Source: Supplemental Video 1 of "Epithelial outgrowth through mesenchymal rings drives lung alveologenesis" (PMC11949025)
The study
The authors cut living lung slices (300–400 µm thick) from neonatal mice, keep them in culture, and film them in 3D for two to three days with scanned oblique-plane illumination (light-sheet) microscopy, to follow cells while alveoli form.

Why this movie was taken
It is part of the basic description of epithelial cells in untreated slices. The file's caption is only a number; the text and colours point to Sftpc-CreERT2;mT/mG slices made on postnatal day 5, after tamoxifen on days 3 and 4. Green is membrane GFP in Sftpc-lineage cells (alveolar type 2 cells when labelled, and their descendants); magenta is membrane tdTomato in all other cells. Frames are 3D renderings of a volume imaged 100–150 µm deep, for up to 72 h. The opening is one tilted view (scale bar 30 µm, clock near 4 h). The end has four panels: an overview and three close-ups, apparently one outlined green cell from different angles; arrows are added. The frame interval is not stated.

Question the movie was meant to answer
Do the labelled epithelial cells change position or shape over time, and if so how, singly or in groups?

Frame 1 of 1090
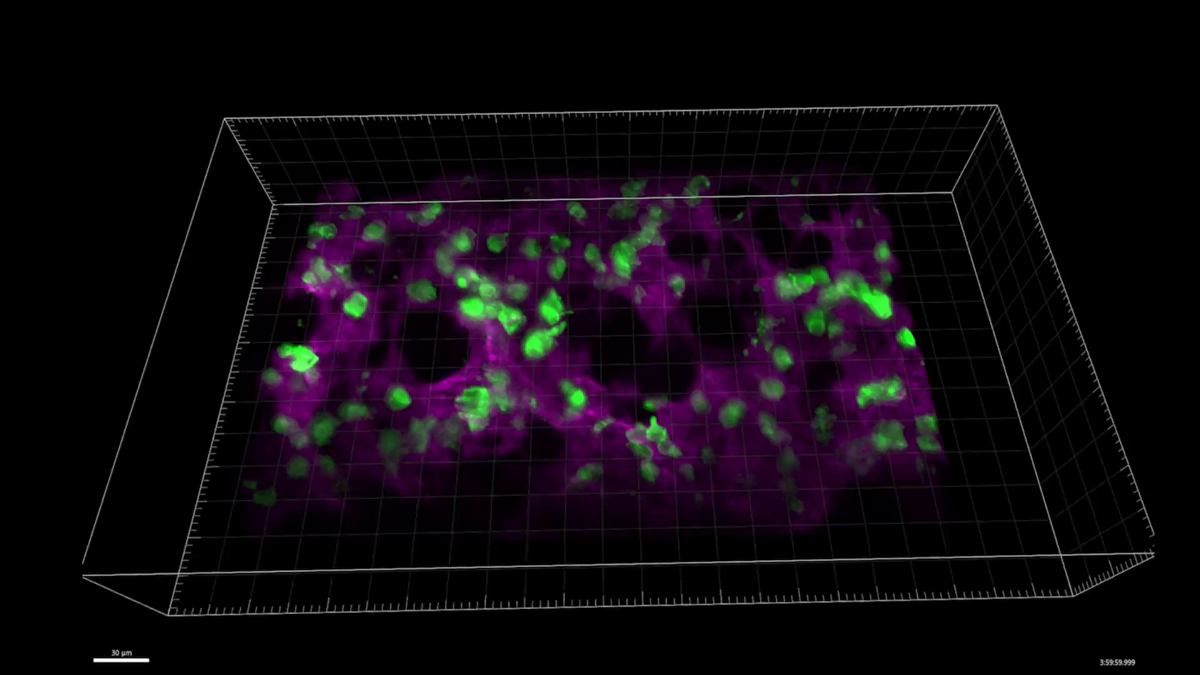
This slice holds distal mouse lung at postnatal day 5, when alveolarization is under way: new septa rise from the walls of simple airspaces and subdivide them. Those walls carry cuboidal alveolar type 2 (AT2) cells, which make surfactant and act as progenitors, and thin type 1 cells that spread for gas exchange, over a core of capillary endothelium, fibroblasts including myofibroblasts, and matrix. Tamoxifen switched Sftpc-expressing cells and their progeny to membrane GFP; tdTomato marks everything else, so it outlines the septa without separating their cell types.

About 4 h into the recording, the tissue keeps an open architecture, with tdTomato-positive walls surrounding unlabelled airspaces tens of micrometres wide. Most GFP cells are compact, roughly 10–15 µm across, as expected for AT2 cells labelled only a day or two earlier. They sit singly or in tight groups along the walls; a single frame cannot tell whether the groups are clones or neighbours labelled independently. A few are less regular: one in a cluster bordering the central airspace bears a blunt projection, and others have thin extensions. These may be motile protrusions or fixed shape. Small GFP fragments nearby could come from a damaged cell. The film will test whether these cells move or reshape, alone or together, beyond any drift of the whole tissue.

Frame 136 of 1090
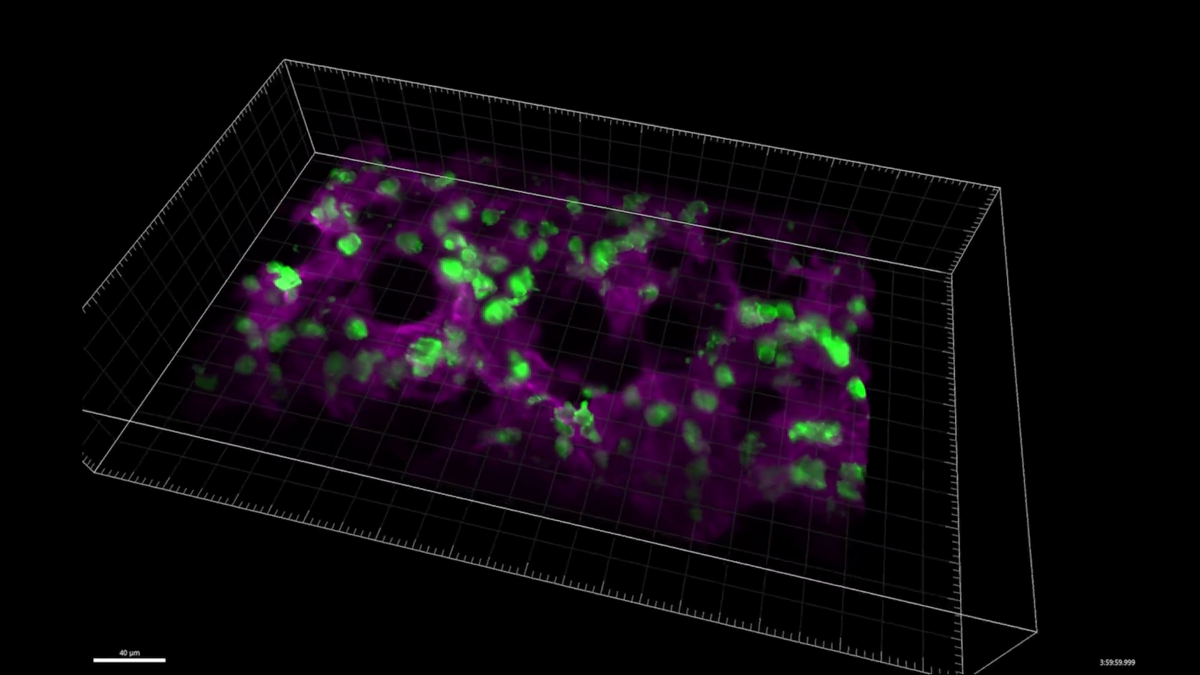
No biological time passes here: the recording clock stays at about 4 h while the same volume is turned, so none of the apparent displacement is migration, and no cell has changed shape.

The turn does help with anatomy. The GFP-positive groups beside the airspaces stay together as the angle changes, which supports real proximity within the walls rather than chance overlap in depth, although the swing is modest and cannot prove contact or shared ancestry. The cell with the blunt projection keeps it from this side, so the projection is probably a real extension into or along the airspace, still of unknown motility. The tdTomato-positive walls continue around the open lumens, linking the epithelial groups through a shared septal scaffold that could carry them passively if it deforms later.

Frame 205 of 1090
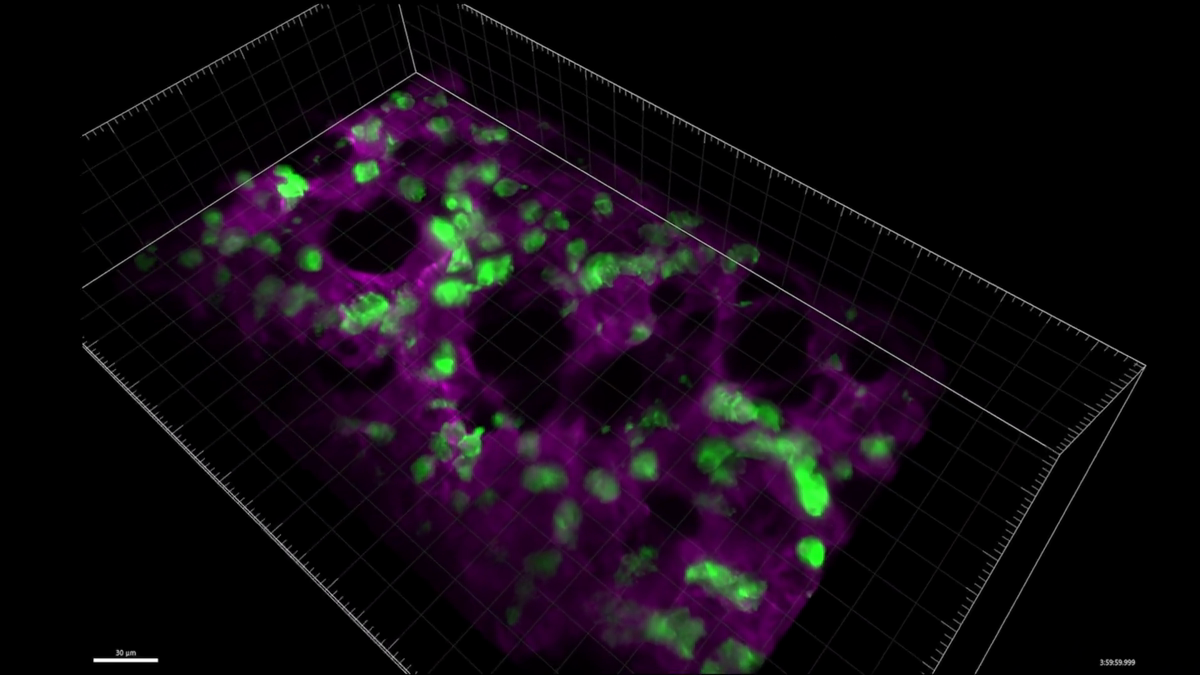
The tissue is still held at about 4 h while the view turns and moves closer, so again no cell has moved, grown or changed shape; cells that look longer or larger do so because of the new angle.

The turn clarifies how epithelium and septa are arranged before the test begins. One airspace, roughly 45 µm wide, is now seen ringed by a continuous tdTomato-positive wall, with GFP-positive cells spaced around it. Between the larger central airspaces, a blunt tdTomato-positive partition carries a GFP-positive cell near its edge. It could be a growing septal crest, but equally an established wall seen obliquely. Near the cut-off side of the volume, GFP-positive cells form a curved band about 50 µm long, too long for one cuboidal AT2 cell; it is probably several neighbours in a row, though their borders are not resolved. The irregular cluster keeps its projection, strengthening the case that it is real.

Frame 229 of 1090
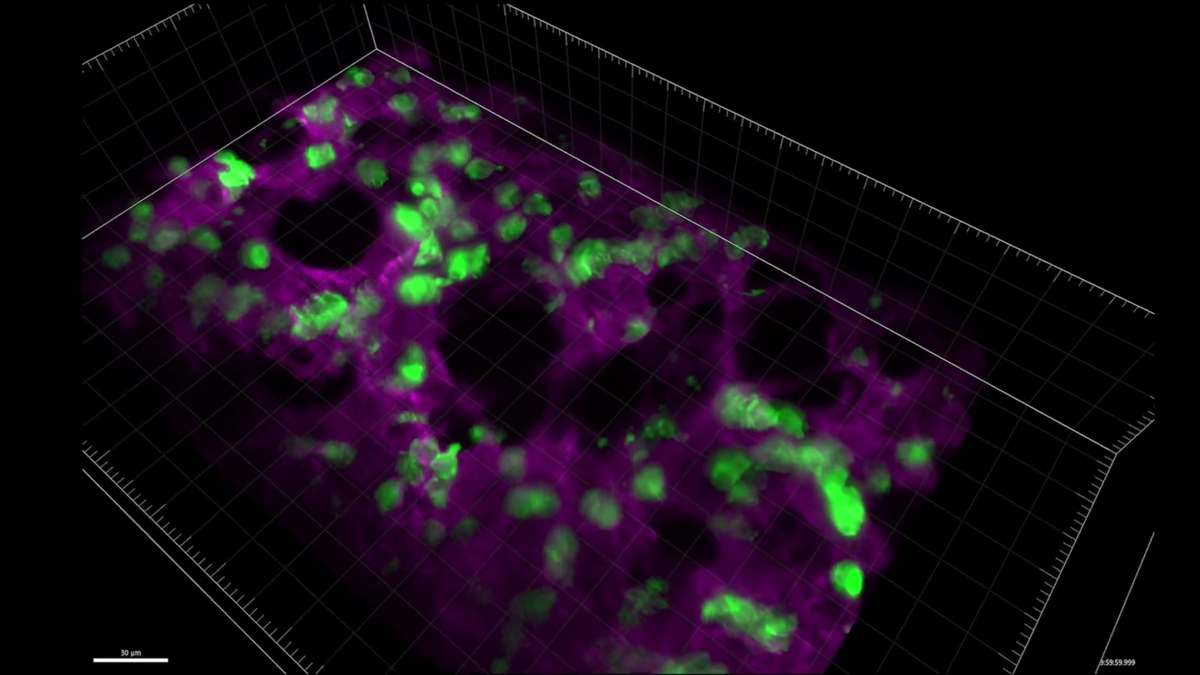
The tissue is still at about 4 h, so no cell has moved or changed shape. The ringed airspace looks bigger only because the view has closed in, and against the scale bar it stays about 45 µm wide.

The closer view shows the septal junction between this airspace and the larger central one more clearly. Several GFP-positive cells crowd there, mostly rounded, with at least one angular, wedge-like cell among them. AT2 cells often sit at such junctions in other lungs, and tight packing could explain the angular outline without any migration. Brighter tdTomato-positive strands run along the same wall; they may be capillary endothelium or myofibroblasts, which this label cannot distinguish. The fine ridges on the nearby GFP-positive group may come from sampling or rendering, so I would not read them as protrusions. These positions and outlines are the baseline for judging later movement.

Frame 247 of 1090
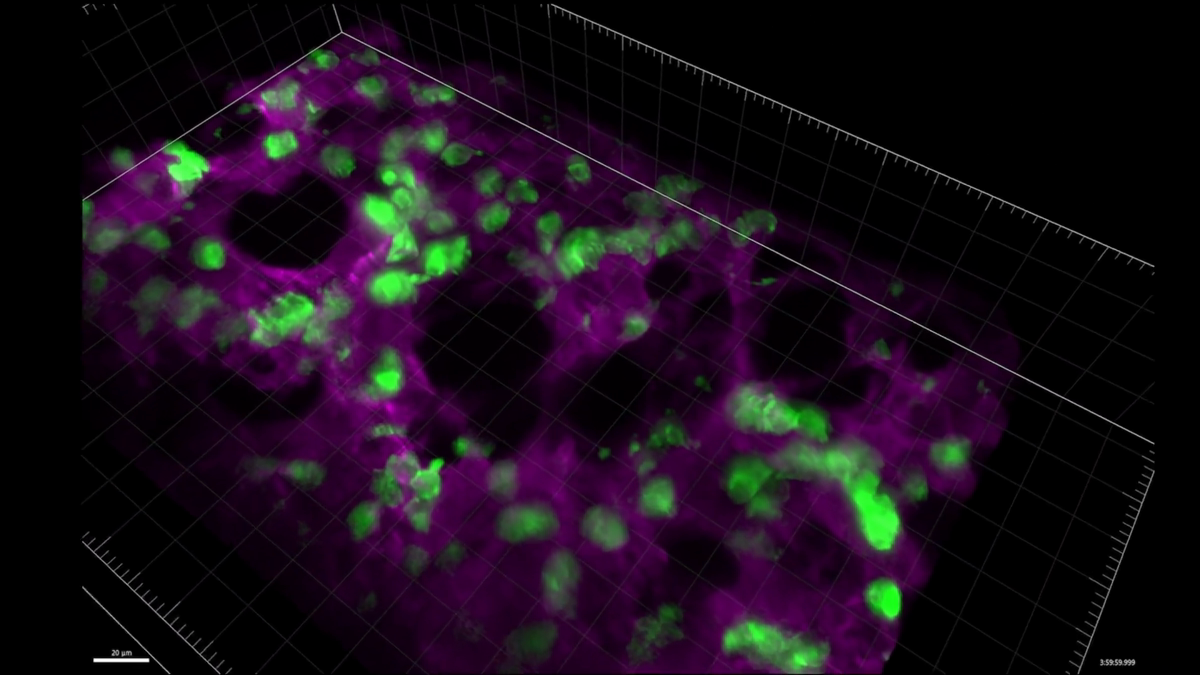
The tissue is still held at about 4 h, and the epithelium does nothing new: the GFP-positive cells keep their neighbours, outlines and places around the airspaces while the view closes in. The ringed airspace still measures about 45 µm against the new scale bar, so its wall has neither stretched nor contracted.

The closer view adds one detail. In the irregular cluster beside the central airspace, GFP marks thin rims around paler interiors, as expected for a membrane reporter, and some tdTomato signal lies among these rims. It could come from unlabelled neighbours in front or behind, or from tdTomato left in recently recombined cells; in other mT/mG tissues this protein persists for days after Cre acts. The cluster therefore probably holds several cells, with the blunt projection belonging to one at its edge. Whether that projection moves remains untested until the clock advances.

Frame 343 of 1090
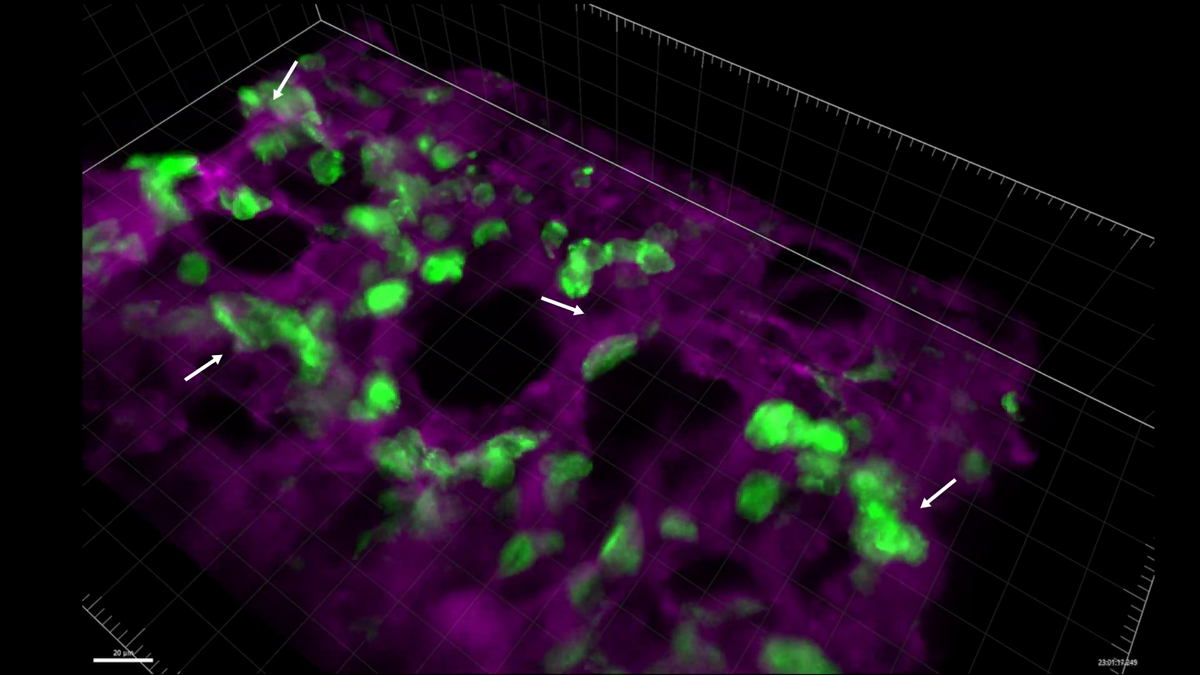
With the clock now running from about 4 h to 23 h, the epithelium reorganizes in groups while the septa reshape beneath it. The arrowed group between the ringed and larger central airspaces extends from a bright core of about 20 µm into an arched band of roughly 45 µm, mostly by mid-interval; several cells may contribute, by spreading, alignment or both. The curved band near the cut-off side, also arrowed, does the reverse and bunches into a lobed cluster by about 13 h. Beside the irregular cluster, two flanking cells lengthen until they meet as a chain along the wall, while the cluster itself dims in place and its blunt projection is lost by about 7 h.

On the partition between the central airspaces, a compact GFP-positive cell lengthens to more than 25 µm along the lumen edge by about 18 h, then shortens to just over 20 µm. That is not steady flattening toward a type 1 shape; crawling or stretch by the wall could also produce it.

A tdTomato-positive wall fills the gap between the central airspaces within about 5 h, and the ringed airspace then loses about half its visible area. Settling or a depth shift probably contributes to such fast change, besides septal remodelling. Yet junctional cells stay compact while nearby groups elongate, which uniform drift cannot explain and which favours locally active rearrangement.

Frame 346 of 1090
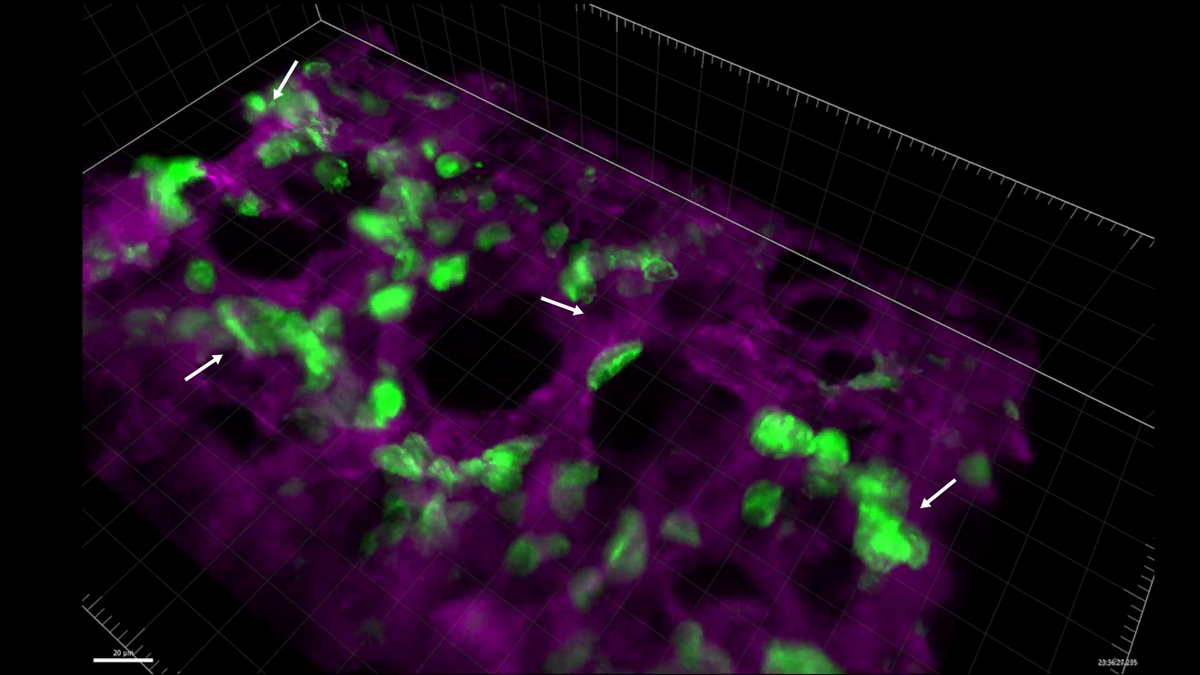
Over about 35 minutes (clock 23:01 to 23:36), the tissue mostly shifts as a block, and the epithelium shows no clear new rearrangement. GFP-positive cells at the junction, on the partition and in the far groups all move about 2–3 µm the same way, largely within the first 12 minutes or so. That shared step points to slice settling or stage drift rather than migration.

Several cells also change appearance at that step: one on the ringed airspace's wall shrinks and dims, a rounded neighbour looks hollower, and small lumens open toward the far edge. Tissue shifting in depth, so that the volume cuts it at another level, would probably explain this better than simultaneous shape change or death. It also makes the earlier narrowing of the ringed airspace less secure.

The arched band keeps its roughly 45 µm length, and the partition cell stays about 20 µm long against the lumen. Both shapes therefore outlast the shift, but neither extends further here.

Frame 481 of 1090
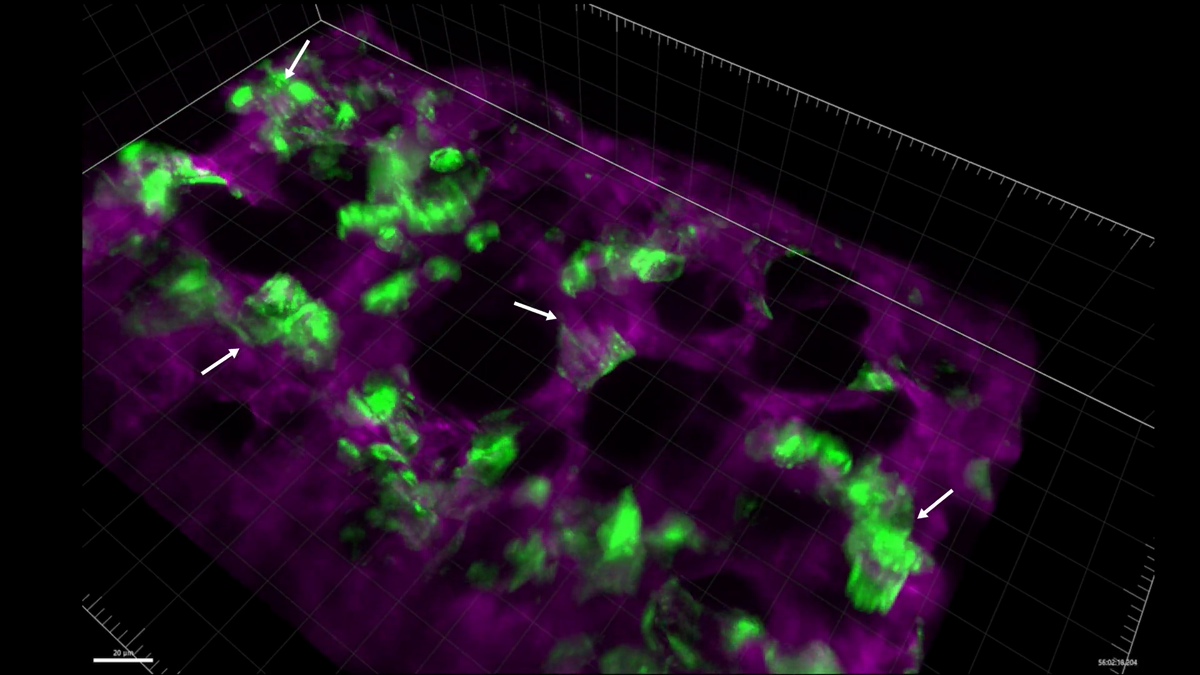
Over about 32 hours (clock 23:36 to 56:02), the epithelium remodels in different ways at neighbouring sites. The arched band gradually gathers into a cluster about 30 µm across, losing its trailing end, so its earlier extension was reversible. Cells probably pulled together through shared junctions, though turnover or shift in depth could contribute. The lobed cluster near the cut-off side instead pushes out a broad lobe between about 37 and 52 h. Across the ringed airspace, separate rounded cells give way to a broad, nearly continuous group, while a bright cell or small group at the far wall sends a tapered process along the lumen edge, mostly late.

The partition cell changes most tellingly: between about 28 and 36 h its narrow profile becomes a dimmer sheet, later roughly 20–25 µm across, with a brighter lumen edge. This fits spreading toward a type 1-like shape better than crawling, although a tilting wall could expose more of its face and no fate marker is present.

Several airspaces also widen, the larger central one by about a quarter, and late on the tdTomato-positive wall beneath the partition narrows from about 35 to 20 µm. Wall stretch may carry cells along, but opposite behaviours nearby argue for local activity too.

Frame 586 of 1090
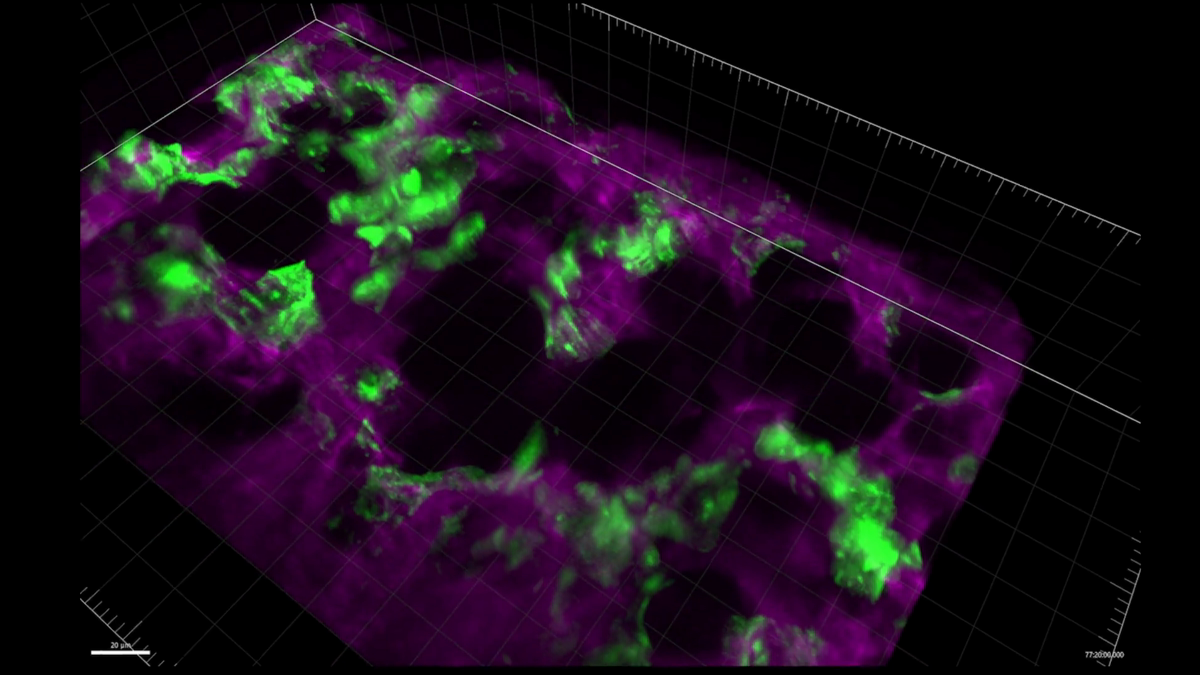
Over about 21 hours (clock 56:02 to 77:20), the epithelium keeps moving from compact groups toward flattened, lumen-lining ones, while the septa around it open up. The former arched band, a rounded cluster at the start, gradually becomes angular, with a sharp edge facing the ringed airspace and a dim sheet reaching the neighbouring group. Across that airspace, the far-wall process lengthens along the lumen, and rounded junctional cells become elongated. Such gradual, local changes suggest active spreading, probably with shared tension.

The central airspaces change most. The tdTomato-positive wall between them thins from about 20 µm to a neck of about 10 µm near 69 h and is gone by about 75 h, so the two lumens appear to join. From about 65 h a GFP-positive process on the lower wall lengthens along this wall to roughly 30 µm, with a small separate GFP piece between its tip and the partition, so it never clearly spans the gap. As the neck fails, it shortens to a spike under 20 µm by 77 h. The partition cell stays sheet-like, with a narrow new arm along the lumen, at what now looks like a free septal tip, but this tip appeared by loss of a connection, not by crest growth. Wall rupture or retraction is possible. No sudden block shift accompanies the loss, yet neighbouring walls fade too, so a gradual shift in depth may contribute.

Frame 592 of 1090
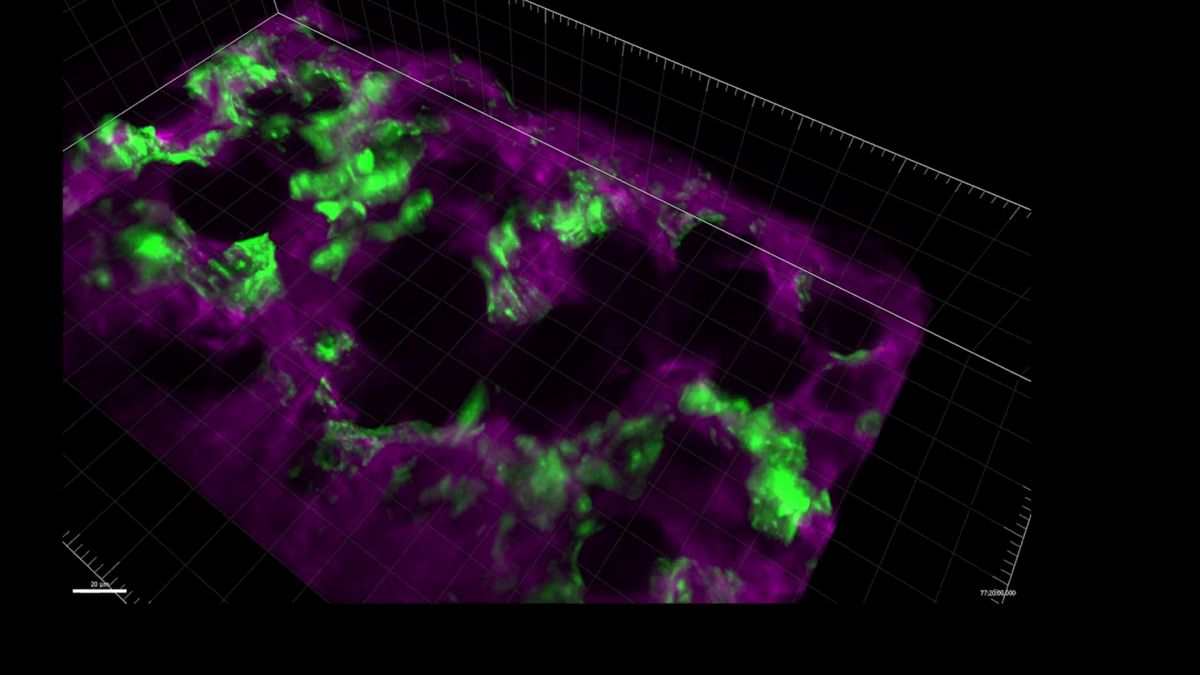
The tissue is held at its last time point, about 77 h on the clock, so no cell moves or changes shape here; the whole volume shrinks together with its scale bar as the display pulls back.

This still state is the endpoint after roughly 73 h of recording. The partition cell remains a ridged sheet a little over 20 µm across at the free-looking septal tip, and the spike still stands on the opposite wall, with no GFP-positive strand visible between them. The former arched band keeps its angular edge toward the ringed airspace, while the thick chain near the cut-off side stays compact. Flattened and compact lineage cells therefore coexist at the end, which argues against uniform spreading of the epithelium. Probably only some cells moved toward a type 1-like shape, but without a fate marker the sheets could also be stretched AT2 cells.

